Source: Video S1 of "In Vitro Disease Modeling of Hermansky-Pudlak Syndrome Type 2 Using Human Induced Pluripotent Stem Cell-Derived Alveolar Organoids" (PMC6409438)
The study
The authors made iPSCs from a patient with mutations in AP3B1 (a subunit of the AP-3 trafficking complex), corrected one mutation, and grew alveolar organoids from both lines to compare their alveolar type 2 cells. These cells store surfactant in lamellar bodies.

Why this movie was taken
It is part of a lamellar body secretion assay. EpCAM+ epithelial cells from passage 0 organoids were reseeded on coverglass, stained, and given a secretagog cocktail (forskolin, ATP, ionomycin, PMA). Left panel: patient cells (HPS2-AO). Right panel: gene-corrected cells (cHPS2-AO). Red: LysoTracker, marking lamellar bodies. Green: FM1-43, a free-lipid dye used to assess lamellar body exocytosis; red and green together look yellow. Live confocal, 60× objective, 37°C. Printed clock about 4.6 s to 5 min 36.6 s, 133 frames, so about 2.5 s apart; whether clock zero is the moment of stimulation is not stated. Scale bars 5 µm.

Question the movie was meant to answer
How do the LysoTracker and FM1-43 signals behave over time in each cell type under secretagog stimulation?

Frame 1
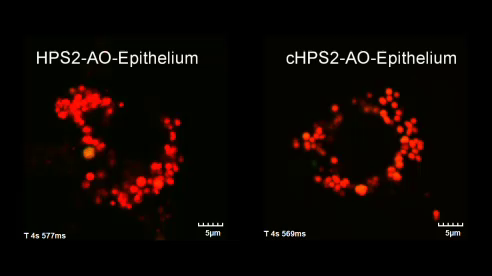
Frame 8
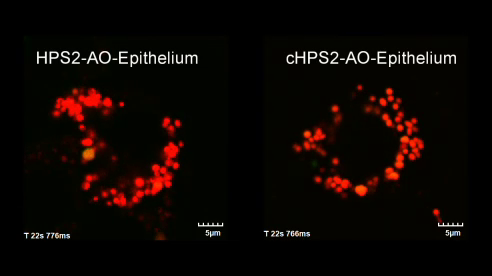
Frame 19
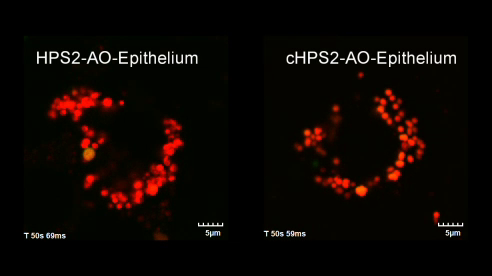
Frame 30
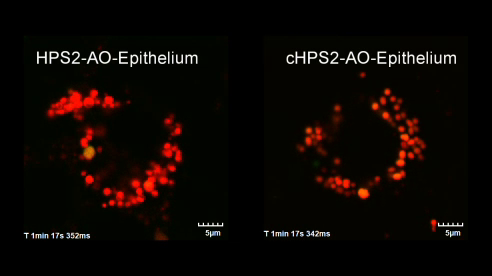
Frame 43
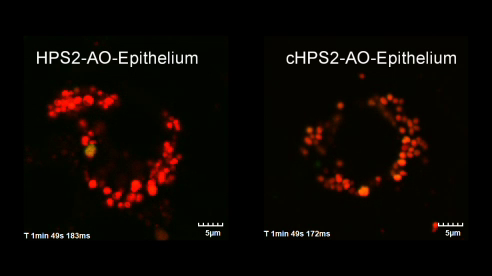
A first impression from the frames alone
FM1-43 content, rather than genotype alone, may predict how fast a body loses LysoTracker. Seen: the double-labelled body changes from LysoTracker-rich to balanced while nearby patient bodies stay dominated by LysoTracker. Its loss (over half in the notes) is closer to the corrected cell's population, whose bodies also start with FM1-43. Inference: FM1-43-containing compartments in both cells may be less acidic or leakier, or the dye may sensitise light damage or quench LysoTracker. The genotype contrast could then partly reflect unequal FM1-43 loading. Many patient bodies are clipped at the display ceiling, which hides their losses, and the faintly FM1-43-positive large body of the lower row stays bright, so the link is uncertain.

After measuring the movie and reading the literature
Green dye does not explain cells' different fading
In one patient lung cell a vesicle rich in green lipid dye did lose over half its red acid-compartment dye, but 13 of 14 green-poor vesicles in the one gene-corrected cell lost red faster early on, so green dye content cannot by itself explain the difference between the two cells.

What cannot be tested comes first: there is one cell per genotype, one stimulated movie, heavy clipping, and no run without FM1-43 or without stimulation. Cause is therefore open throughout.

Lamellar bodies hold LysoTracker because they are acidic; FM1-43 lights up when it reaches their lipid, classically after fusion. The first reader saw one patient body carrying both dyes lose its red while red-only neighbours seemed stable, and proposed that dye content rather than genotype alone predicts the loss.

The body is real. Its red falls from 225 to 99 and its green from 103 to 72. Its centre and its mostly unclipped outer zone both halve by frames 81-88, so clipping does not create the loss. The corrected bodies end at a similar fraction of their red (median 0.46, n = 26), but they gain green and this body does not.

The claim across cells fails a direct count. In the first 90 s, 13 of 14 FM1-43-poor corrected bodies lost more red than this FM1-43-rich patient body; they keep a median 0.58, it keeps 0.88. If FM1-43 content set the rate, the order should be the opposite. Within the corrected cell, initial green does not predict total loss (rho 0.01, n = 26), and a late negative trend disappears once red brightness is accounted for. Simulation shows that clipping could hide a moderate effect there.

Within the patient cell the evidence leans the reader's way, and I report it as such. The double-labelled body lost more red than 9 of 11 FM1-43-poor tracks early and 6 of 6 later, and cleaned slope data give a partial correlation of -0.37 (p 0.02, 38 segments). This is weak: segments repeat bodies, most early neighbours are clipped, several tracks rise, and faint green is largely spill from red. A whole-cell rank estimate says that the patient cell also dims to 0.51-0.58, which disagrees with those near-stable tracks.

The source paper shows LysoTracker dimming in both genotypes, including patient bodies almost free of FM1-43 (Figure 4B). It does not plot that loss alone, and its secretion score divides the FM1-43 change by the LysoTracker change. Figures 3 and S3 do not address the question. The nearest paper opened, PMC3897396, uses both dyes as fusion reporters in separate assays; nothing new is established beyond it.

Conclusion: for these two cells, FM1-43 content does not account for the early difference in LysoTracker loss. A smaller effect inside the patient cell is neither shown nor excluded.

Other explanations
1) FM1-43 sensitises or quenches LysoTracker. For: the within-patient trend and the double-labelled body's faster loss than its tracked neighbours. Against: 13 of 14 corrected bodies reverse the order early; no independent relation in the corrected cell. Simulated moderate and strong effects gave median rho -0.12 and -0.39 against observed 0.01, the moderate one overlapping it. About 0.08 as the main cause of the cell difference; about 0.15 as a minor effect.
2) The double-labelled body is already fused, leaky or less acidic. For: FM1-43 present at the start; LysoTracker leaves after fusion; fades faster than its patient neighbours. Against: no FM1-43 gain and a gradual loss over minutes. About 0.25 for this one body; untested.
3) Ordinary bleaching. For: LysoTracker was washed out before imaging; it bleaches under strong light; both cells fade. Against: the cells differ early, but the light dose for each is unstated. Likely contributor, untested.
4) Focus drift and tracking loss. For: several patient tracks rise (ratios up to 2.01). Against: unlikely to give a steady fall in red with rising green in 26 corrected bodies. It weakens the patient-cell comparisons in both directions.

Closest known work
Nearest: PMC3897396 (passages opened): FM1-43 entry reports lamellar body fusion, and LysoTracker rapidly leaves a body after fusion. Same dyes and organelle; differs in using rat cells and separate assays for the two dyes. PMC4359923 (passages opened): LysoTracker decrease taken as the time of fusion; no FM1-43 comparison seen in those passages. PMC7254985 (passages opened): LysoTracker Red fully bleached after 80 s at full laser power (15 mW) in SIM; no relation to FM1-43 seen there. PMC8570015 and PMC2821907: word searches for these dyes gave no match. Left as new: nothing established. A relation of initial FM1-43 to LysoTracker decay was not found in print, but it is not established here either.

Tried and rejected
Seeding on the brightest green landed on title and scale-bar pixels and was discarded. The first patient slope test included mis-tracks on the scale text; the cleaned rerun moved against my reading and is reported. Raw slope vs G/R (0.19, 0.30) was not used because red sits on both sides. The early positive correlation over all 39 corrected bodies (rho 0.43, p 0.006) was rejected because the bright green-rich bodies start clipped; the late negative one (-0.48) is not independent of red brightness. The earlier claim that the double-labelled body stands out mainly because of clipping is withdrawn: its unclipped outer zone and 6 of 6 later tracks show a real, faster loss than the neighbours that could be tracked, although tracked patient bodies are few and favour those staying bright and in focus. The whole-cell rank-matched estimate (0.51-0.58) disagrees with those near-stable tracks and this is unresolved. Figures could be viewed but not measured.

